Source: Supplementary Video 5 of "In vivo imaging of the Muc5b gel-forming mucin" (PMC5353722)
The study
The authors use a knock-in reporter mouse, in which the secreted gel-forming mucin Muc5b carries a monomeric enhanced GFP tag at its end, to look at Muc5b in tissues, in living anaesthetised mice and in embryonic lung explants.

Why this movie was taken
It extends their live imaging of the vagina to pregnant mice. A fibre probe for confocal laser endomicroscopy (Cellvizio, 488 nm laser) is placed in the vagina. Top panel (+/+): wild-type pregnant mouse, the negative control (E15.5). Bottom panel (ki/+): pregnant mouse with one Muc5b-GFP copy (the transgenic mice were imaged between E11.5 and E17.5; the exact day for this one is not given). Green is fluorescence collected by the probe: GFP-tagged Muc5b, though hairs and debris can also autofluoresce. The white outline marks the probe's field of view. Scale bars 100 µm. No clock is printed; the frame interval is not stated.

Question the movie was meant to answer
Is Muc5b-GFP signal detectable in the vagina of a living pregnant mouse, and if so, what are its amount, form and distribution compared with the wild-type control?

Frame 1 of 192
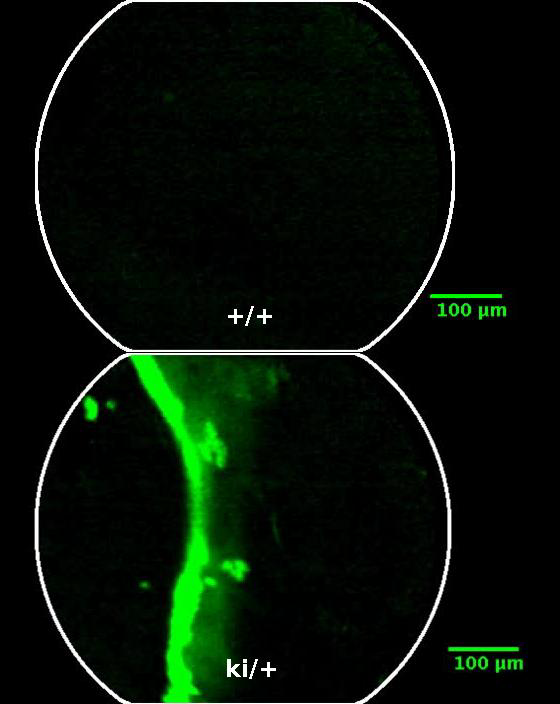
The system is the mucus of the vaginal lumen in a living pregnant mouse. Muc5b is a gel-forming mucin: secretory cells package its long, heavily glycosylated chains into granules, and after release these hydrate and expand into a gel. From other work, gel-forming mucins in women come mainly from the cervix, which forms a plug in pregnancy that helps bar microbes from the uterus; in mice the vaginal epithelium itself contains mucin-like granules and makes Muc5b, and a mouse cervical plug has not been examined (PMC7663572). Because GFP is fused to Muc5b itself, the signal should follow the secreted mucin as well as the cells that make it. The probe tests whether that mucin can be seen here, and in what form.

In the knock-in mouse, Muc5b already appears to be present as assembled gel: a continuous strand, roughly 20–40 µm wide, crosses the whole field, with separate clumps and a diffuse haze beside it. The haze is probably thinner or out-of-focus mucus. The strand's uneven width and ragged lower edge suit mucus better than a hair, though autofluorescent hair or debris cannot be excluded from one frame. The wild-type vagina is nearly dark, so tissue background contributes little. Much of the knock-in field is dark too, suggesting Muc5b is concentrated in strands and clumps rather than evenly coating the surface.

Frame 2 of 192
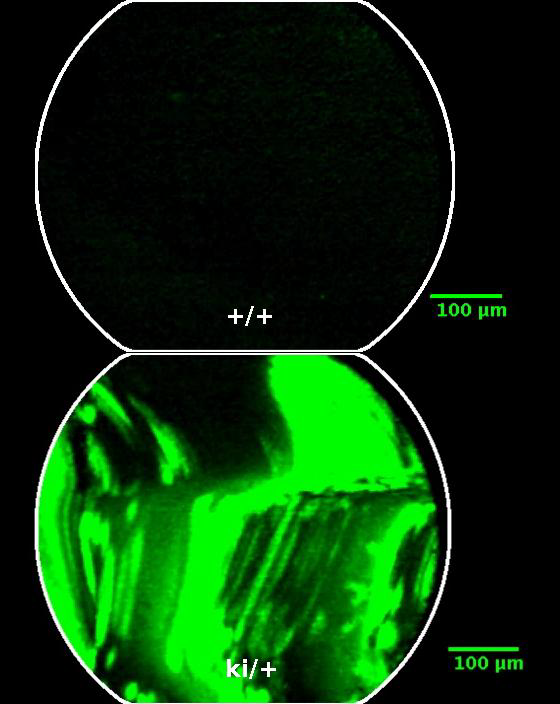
The vaginal lumen now shows much more Muc5b: a solid mass nearly 200 µm across, a broad band and many streaks replace the single strand. The whole pattern changed within one frame, so new secretion is an unlikely cause. More probably the probe moved to a mucus-rich region, or the animal's movement carried gel past it. A sharp break across the field suggests motion during the scan, so some of the streaking may be smear.

Such broad masses are hard to explain as hair, which strengthens the reading of pooled mucin gel, while the wild-type vagina remains almost dark. Muc5b polymers form a viscoelastic network, so shear between probe and wall could also draw the gel into parallel strands with thinner mucus between them. The first view therefore under-represented the mucus: it is patchy, with thick deposits beside nearly bare areas. The brightest regions look saturated, so their Muc5b concentrations cannot be compared.

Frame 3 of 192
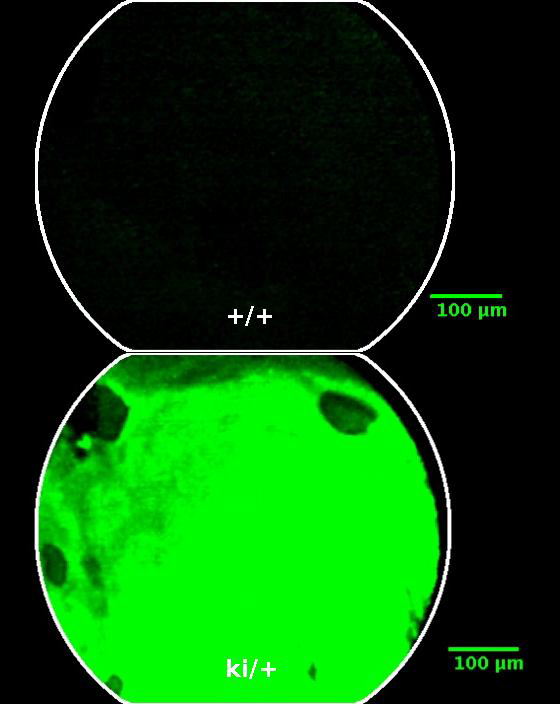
The probe now looks into a nearly continuous pool of Muc5b that fills most of its roughly 600 µm field. The strands and gaps have been replaced wholesale between neighbouring frames, so the probe has probably moved deeper into pooled mucus or pressed against a thick deposit; a burst of secretion would not be expected to rearrange everything at once. The parallel streaks are gone, which fits shear or scan smear as their cause, though this may simply be different mucus.

Sharply bounded, rounded pockets up to about 80 µm across interrupt the gel. Most are too large to be single secretory cells, so they are probably trapped fluid or air, or clumps of shed epithelium that exclude the mucin; the faint signal inside could come from mucus above or below. At one side the gel is mottled, suggesting uneven Muc5b density, but saturation hides any structure elsewhere. The wild-type vagina remains almost dark.

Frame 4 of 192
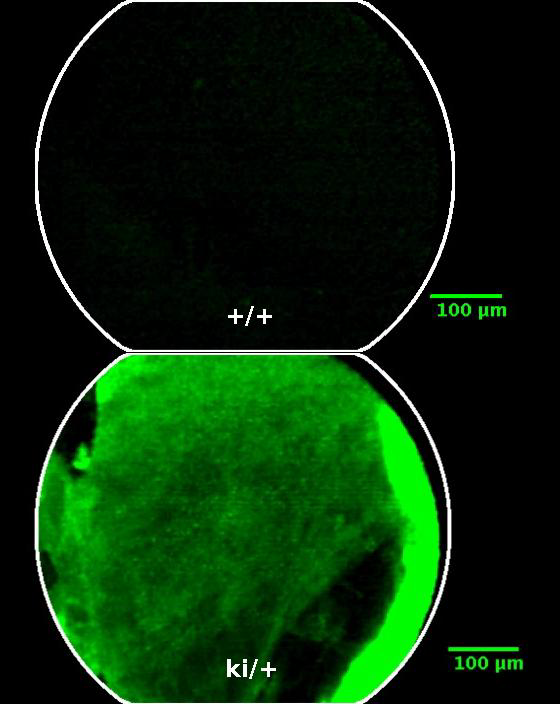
The thick Muc5b pool has cleared from most of the probe's view, leaving a thinner, finely mottled layer between denser remnants. The loss is uneven: mucus on the flank by a dark notch dims by only about a fifth and the small bright clump there not at all, whereas signal in a newly opened gap falls more than thirty-fold. Uniform bleaching or a gain change cannot explain that. Muc5b in a crescent along the opposite margin is still saturated, so any dimming there would be hidden. Loss this abrupt fits gel being sheared or lifted away, or a change in probe contact, better than mucin breakdown.

The clump beside the notch persists nearly in place, as does a dark pocket below it. Some mucus is therefore probably stuck to the probe tip while the rest moves past, so its position need not reflect its place on the vaginal wall.

Faint strands border a nearly empty gap, consistent with cohesive gel being drawn out. The fine bright specks could be mucin aggregates, secretory cells or fibre-bundle texture; they cannot be assigned here. The wild-type vagina remains almost dark, so even this thinner layer is probably Muc5b-GFP.

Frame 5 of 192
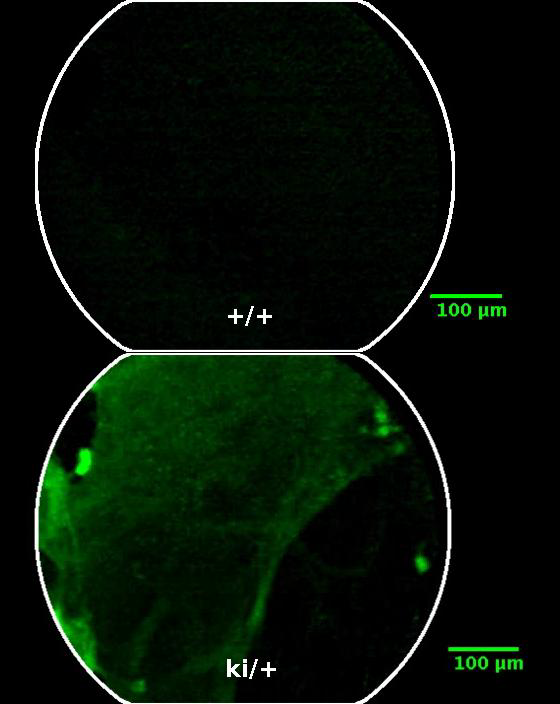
The thick Muc5b deposit has left the margin of the probe's view, and the sheet it bordered has pulled into a smooth, concave edge around a wider, nearly empty gap. A cohesive, cross-linked gel under tension would behave this way: as it is stretched, mucin gathers along the free edge, here brightening into a strand roughly 15–20 µm wide. Faint threads still arc across the gap, probably drawn out as the mass separated. Detachment by probe or wall movement is likelier than enzymatic breakdown, which should not remove a whole mass so abruptly.

Compact clumps about 20 µm across remain where the deposit lay; they could be mucus remnants or mucin-coated shed cells, and autofluorescent debris is possible. The remaining sheet has dimmed, probably by thinning, although some bleaching cannot be excluded. The clump beside the opposite notch is still in place and bright, strengthening the idea that some gel adheres to the probe. The wild-type vagina remains almost dark.

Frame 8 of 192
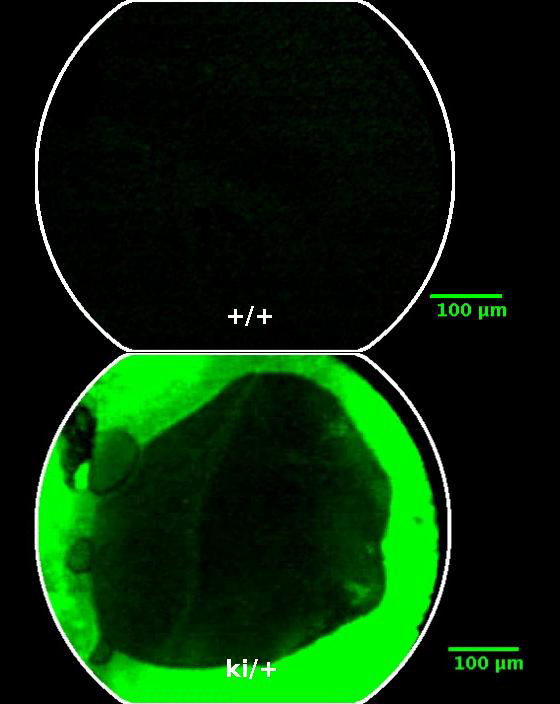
Thick Muc5b gel has moved in around the edge of the probe's view and nearly encloses a dim central space about 400 µm across. The sheet first faded further, then saturated gel entered as a small wedge at one margin, spread along neighbouring margins, and within two frames formed a near-complete ring. This ordered advance fits existing mucus flowing or being pressed against the tip far better than new secretion. The smooth inner border and the sharply outlined, rounded pockets beside it suggest air or fluid trapped as the gel closed in, although tissue pressed against the probe could also exclude mucus.

The earlier sheet's free edge keeps retracting, by about 120 µm in all, in shrinking steps of roughly 55, 45 and 20 µm, and survives as a faint trace across the dim space. The clump by the notch holds its place meanwhile. The clump is therefore probably stuck to the tip, whereas the sheet was still recoiling or being dragged across it before it slowed to a thin residual film. Its fading could reflect thinning, bleaching or less mucus behind it. The wild-type vagina remains almost dark.

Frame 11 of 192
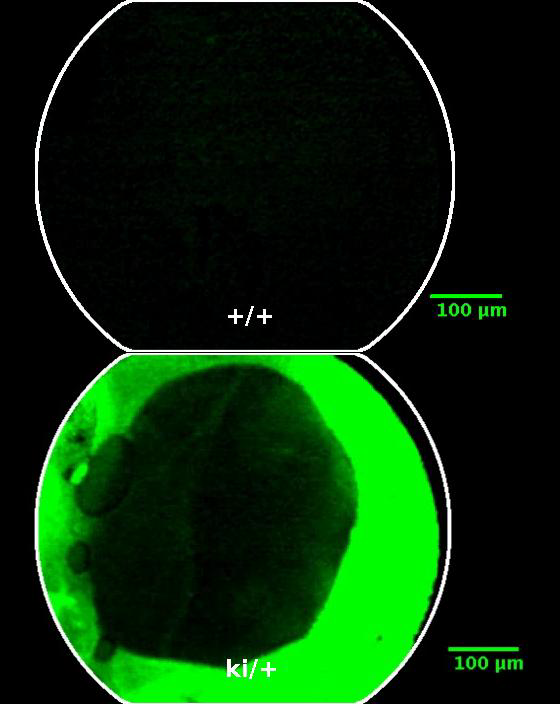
The Muc5b gel is redistributing around the dim space rather than simply closing it. On one flank it has advanced inward by roughly 50 µm, while on the opposite upper flank the border has bowed outward and the once-saturated gel beside it has thinned to a mottled layer. The corners are smoothed out frame by frame and the space becomes rounder. This suggests a deformable pocket of air or fluid reshaped by pressure and perhaps surface tension, although shifting probe contact could do the same. The border stays sharp, so there is no sign of mucin dispersing into the space, as expected for a cross-linked gel.

The largest neighbouring pocket has been squeezed from round to oval, arguing against rigid debris. The bright clumps near the advancing edge brighten briefly, then disappear, probably overrun by gel or carried out of focus. The residual film trace and notch clump shift only slightly, still fitting material stuck to the tip. The wild-type vagina remains almost dark.

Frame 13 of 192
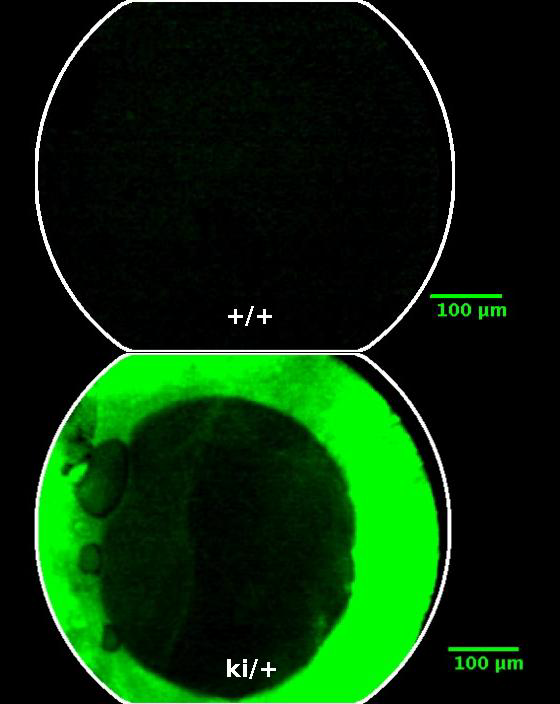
The enclosed space is moving through the Muc5b gel as a unit while settling into a nearly circular outline. Over two steps, gel on the upper flank advances about 45 µm and recovers from a mottled layer to near saturation in places, while gel on the opposite flank gives way by a similar distance. The space keeps roughly the same area, so the gel is being displaced around a nearly fixed volume rather than filling it.

The last angular corner has rounded off, strengthening the trapped-bubble reading. Air is now somewhat likelier than watery fluid, which should have little interfacial tension with a hydrated gel, although elastic recoil of the mucin network could also round the border.

The residual film trace and notch clump hardly move as the border slides past, supporting their attachment to the probe. Haze inside one flank fades, so it was probably thin or out-of-focus mucus. The wild-type vagina remains almost dark.

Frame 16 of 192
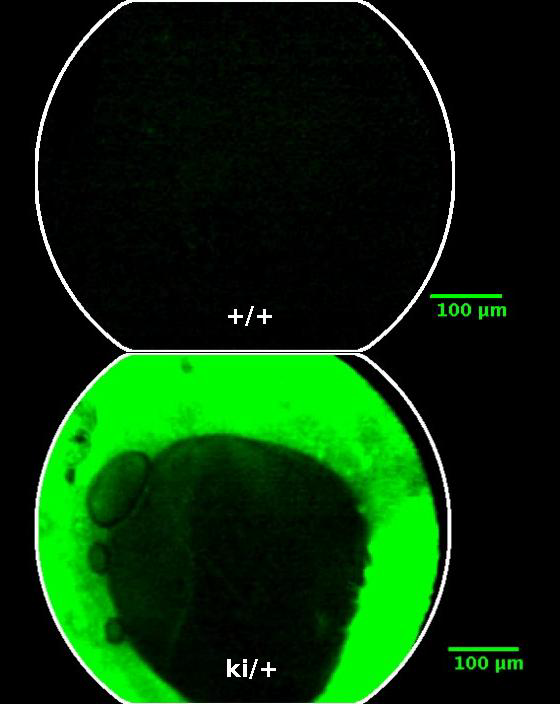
The space is still travelling through the Muc5b gel but is no longer settling into a circle. Over three frames the upper border advances steadily, about 50 µm in all, and the gel behind it nears saturation. The opposite rim slides out of the probe's view, so the space's volume can no longer be followed.

One flank straightens, a blunt corner forms above it, and fine indentations roughen its edge. A free air–liquid interface should smooth these irregularities, so my earlier preference for air now looks weaker: the gel is probably solid-like enough to hold a ragged edge, or is pinned to the probe or wall, though trapped air is still possible. Beside that corner, saturated gel gives way to a mottled layer, probably through local thinning or replacement.

The neighbouring pockets shift and tilt with the gel, while the residual film trace stays put, again fitting adhesion to the tip. Mucus now fills most of the notch, and its clump is no longer distinct. The wild-type vagina remains almost dark.

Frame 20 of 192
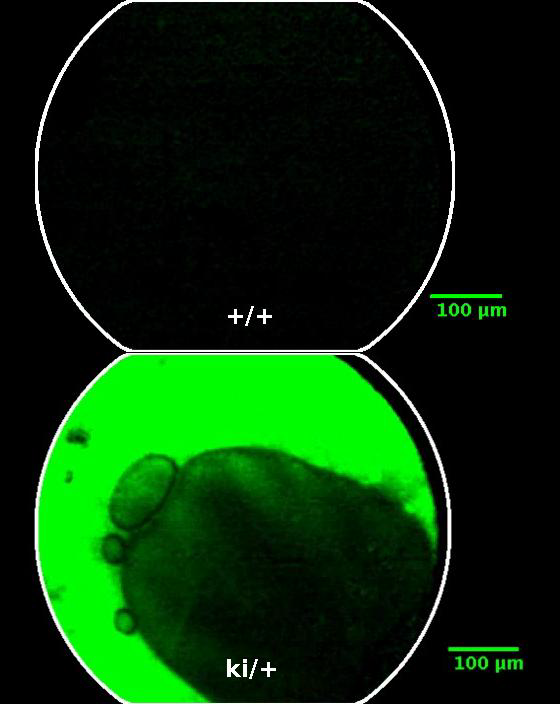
The Muc5b gel is being displaced unevenly, so the space now broadens as well as travels. The flank with the ragged edge retreats by about 100 µm, fastest midway through the interval, narrows to a remnant and then leaves the probe's view. On the opposite side, the gel and its pockets follow in the same direction by only about 20–40 µm. Probe or wall movement shearing the gel, with some of it held back by adhesion, would explain this better than secretion or breakdown.

Above the space, mottled mucus returns to saturation, probably as thicker gel packs in. Broad, hazy folds also appear inside the upper border, perhaps thin Muc5b film or out-of-focus gel beyond the space, so the space is not simply empty.

The small middle pocket relaxes from oval to nearly round, and the pockets keep dark rims around a fainter interior. Both suit air or fluid bubbles, though shed epithelium remains possible. Under the brighter haze, the residual film trace stays within about 5 µm of its earlier place while the gel moves by up to 100 µm, strong support for its attachment to the tip. The wild-type vagina remains almost dark.

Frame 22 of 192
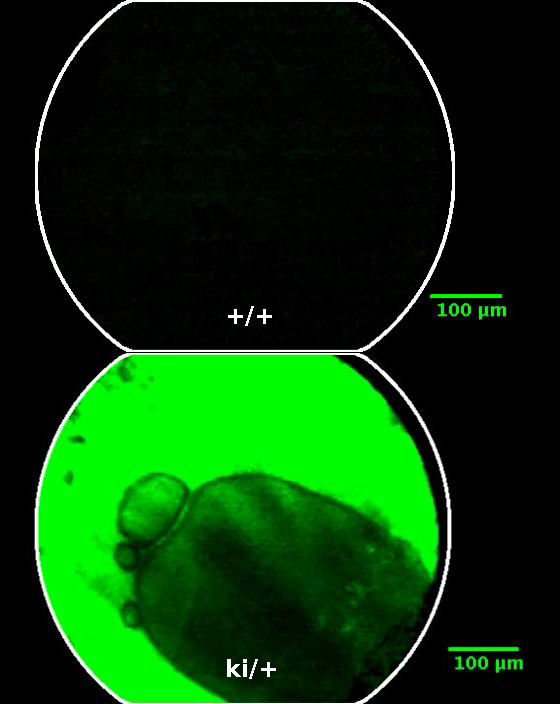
The Muc5b gel is now closing in on the space from two sides. The upper border advances about 35 µm, mostly in the second step, while the lower flank moves inward by a similar amount. Along that flank the two small pockets draw about 20 µm closer together, so the gel is being shortened as well as carried along. The largest pocket changes from oval to rounder, and a thin septum with its own border now separates it from the main space. Compression between probe and wall would explain this local deformation better than the gel sliding as one block.

Inside the space, the folds and the largest pocket's interior brighten, and specks and small clusters become distinct. They stay in place while the border advances toward them, as the residual film trace does, so they are probably stuck to the probe tip rather than part of the moving gel. They could be mucin remnants, mucin-coated shed cells or debris; single cells cannot be resolved. Material on the tip in front of the space says little about what fills it, so air or watery fluid both remain possible. The wild-type vagina remains almost dark.

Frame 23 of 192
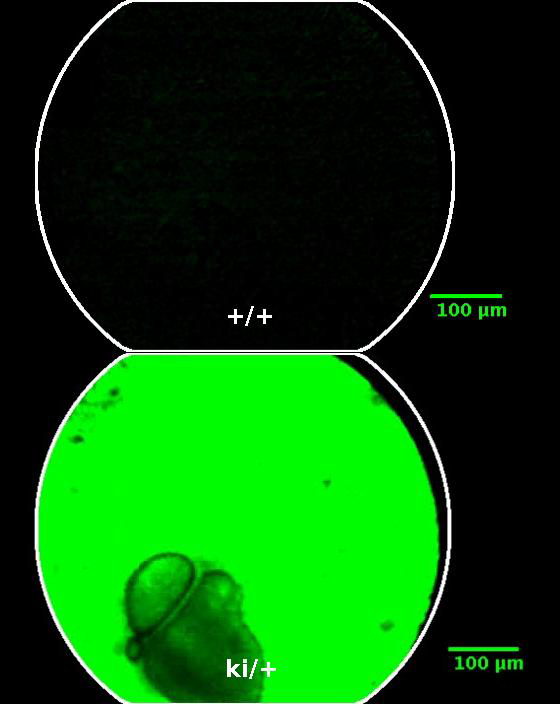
The Muc5b gel has swept over most of the space in a single step, far faster than before. The gel beside the pockets travels largely as a block: the largest pocket and its small neighbour move together by about 125 µm, carrying part of the space out of the probe's view. The opposite flank moves in further, by roughly 200 µm or more, so translation alone cannot explain the narrowing. Thick mucus was probably pushed or sheared across the tip there; new secretion is very unlikely at this speed.

The largest pocket elongates but stays intact, and its thin septum survives. This fits a cohesive mucin film separating deformable compartments, though it does not show whether they hold air, fluid or tissue. On the invading side the border is lobed and ragged, and the speckled layer is no longer distinguishable, probably buried beneath saturated gel. Small dark bodies, roughly 10–20 µm, now interrupt that gel; shed cells, debris or tiny bubbles could exclude mucin. The wild-type vagina remains almost dark.

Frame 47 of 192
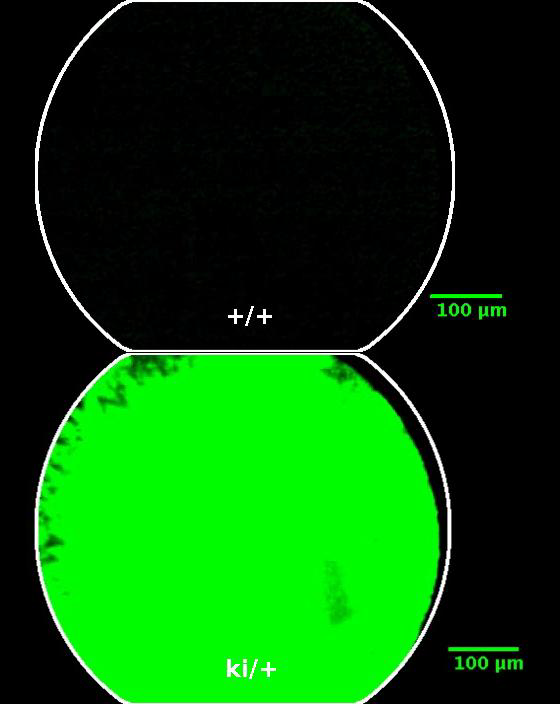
The Muc5b gel closes over the remaining space, leaving a nearly continuous thick layer across the probe's view. Early on, the septum between the largest pocket and the main space is intact in one frame and absent in the next, and a single continuous rim then encloses both. The mucin film between them has probably ruptured and the compartments merged, as air or fluid pockets can and a clump of shed epithelium would not be expected to. A small satellite pocket on the rim outlasts the septum.

The merged space then comes fully into view as a closed compartment roughly 200 µm across, shifts about 150 µm toward the flank, stretches along it to nearly 300 µm while narrowing, and shrinks to a sliver. Compression and shear between probe and wall would explain this sequence better than secretion. While the space closes, saturated signal reaches inside its thin dark rim, so mucus probably lies above or below a flattening pocket, with the rim marking an interface. A faint, rimless patch about 90 µm long then appears some 70 µm from the vanished sliver; it is probably thinner mucus.

Late on, jagged gaps open along the opposite margin, probably where the gel thins or loses contact with the tip. The wild-type vagina remains almost dark.

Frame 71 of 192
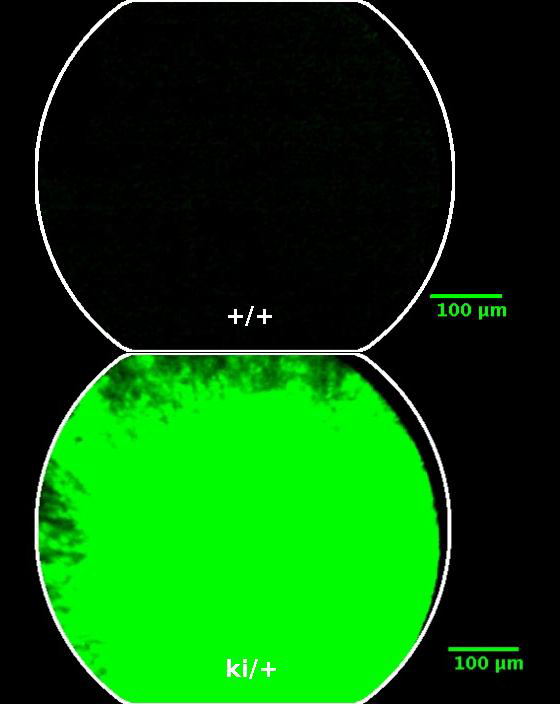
The Muc5b gel still forms a thick deposit over most of the probe's view, but it is thinning or losing contact along two adjoining margins. The gaps there first shrink, then widen unevenly into a nearly continuous mottled band about 50–80 µm deep on the upper side and a separate patch on the flank. Slight tilting or lifting of the probe is the likeliest cause. Bleaching could contribute, but it does not explain the early recovery. Saturation would hide a similar decline at the centre.

A small dark body near that flank does not move. It also stayed put earlier, while the surrounding gel slid by 100 µm and more, so it is almost certainly stuck to the tip and cannot show whether the gel is sliding now.

The mottling probably reflects uneven mucin thickness or hydration; filament-like bridges between dark gaps fit a cohesive gel but do not resolve Muc5b polymers. The faint patch drifts toward the opposite lower margin, enlarges to about 100 µm with a mottled interior, then leaves or disappears, as thinner mucus carried in moving gel would. The wild-type vagina remains almost dark.

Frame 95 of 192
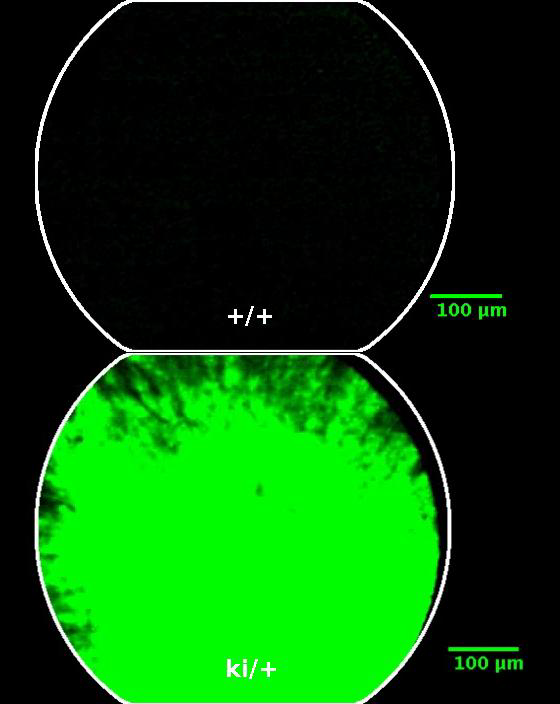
The Muc5b gel is at first nearly still against the probe and then begins to slide, while it thins or loses contact from the edges inward. Over the first half of the interval the mottling barely moves and the upper band hardly changes. In the second half, the texture in the bands travels about 50 µm toward the upper margin, and on the first flank by a similar amount both upward and outward, fastest in the last few frames. Meanwhile the upper band deepens unevenly to about 100–140 µm on either side of a thicker middle section and spreads down the previously intact flank.

Movement and thinning therefore come together, as expected if gel is being dragged and stretched across the tip by probe or wall movement. Late on, the mottling becomes dark, branching clefts between brighter strands. A cohesive mucin network under shear could split this way, with fluid or air perhaps entering the clefts. Bleaching alone is unlikely: the large gap on the first flank partly refills as a lower one grows. The small dark body nearby stays put, as material stuck to the tip should.

A new dark speck, about 10–15 µm, appears within the saturated centre; it could be a shed cell, debris or local thinning. The wild-type vagina remains almost dark.

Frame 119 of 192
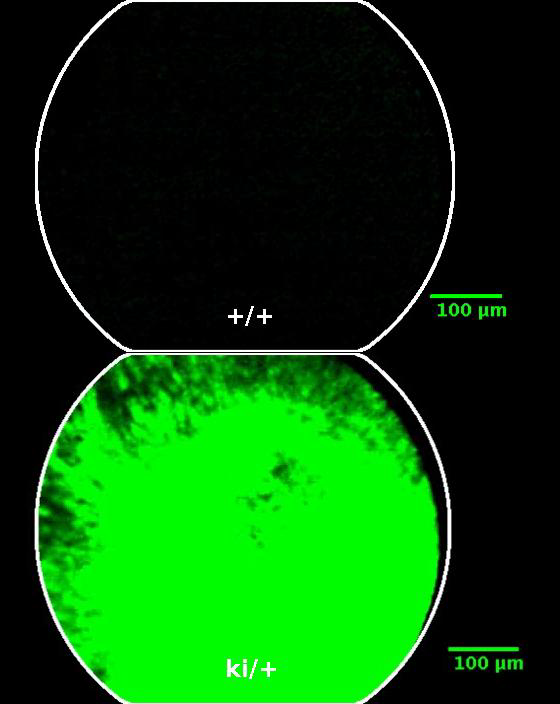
The thick Muc5b gel slides steadily past the probe toward the upper margin and the clefted flank. Mottled texture moves the same way throughout, by roughly 250 µm toward the upper margin in all, with a surge near the middle of the interval; on the flank it also moves outward by more than 100 µm, so the gel fans toward two margins. Probe drift or wall movement dragging a cohesive gel is the likeliest cause.

The upper band first deepens quickly to about 130 µm, and nearly 200 µm at its deepest tongue, with fine streaks across it. The streaks lie roughly along the direction of travel, which suits mucin strands drawn out by shear. The band then recedes to about 60–70 µm in the middle as thick gel is carried into it, while the band on the adjoining flank becomes broader and more continuous, reaching about 80 µm in places. Opposite changes on neighbouring margins argue against bleaching as the main cause.

In the second half, mottled patches covering roughly 100 µm cross the saturated centre and travel with the gel, so they are probably regions of thinner mucus; the earlier central speck does not persist as a discrete body. The small dark body near the flank stays fixed as the gel passes it. The wild-type vagina remains almost dark.

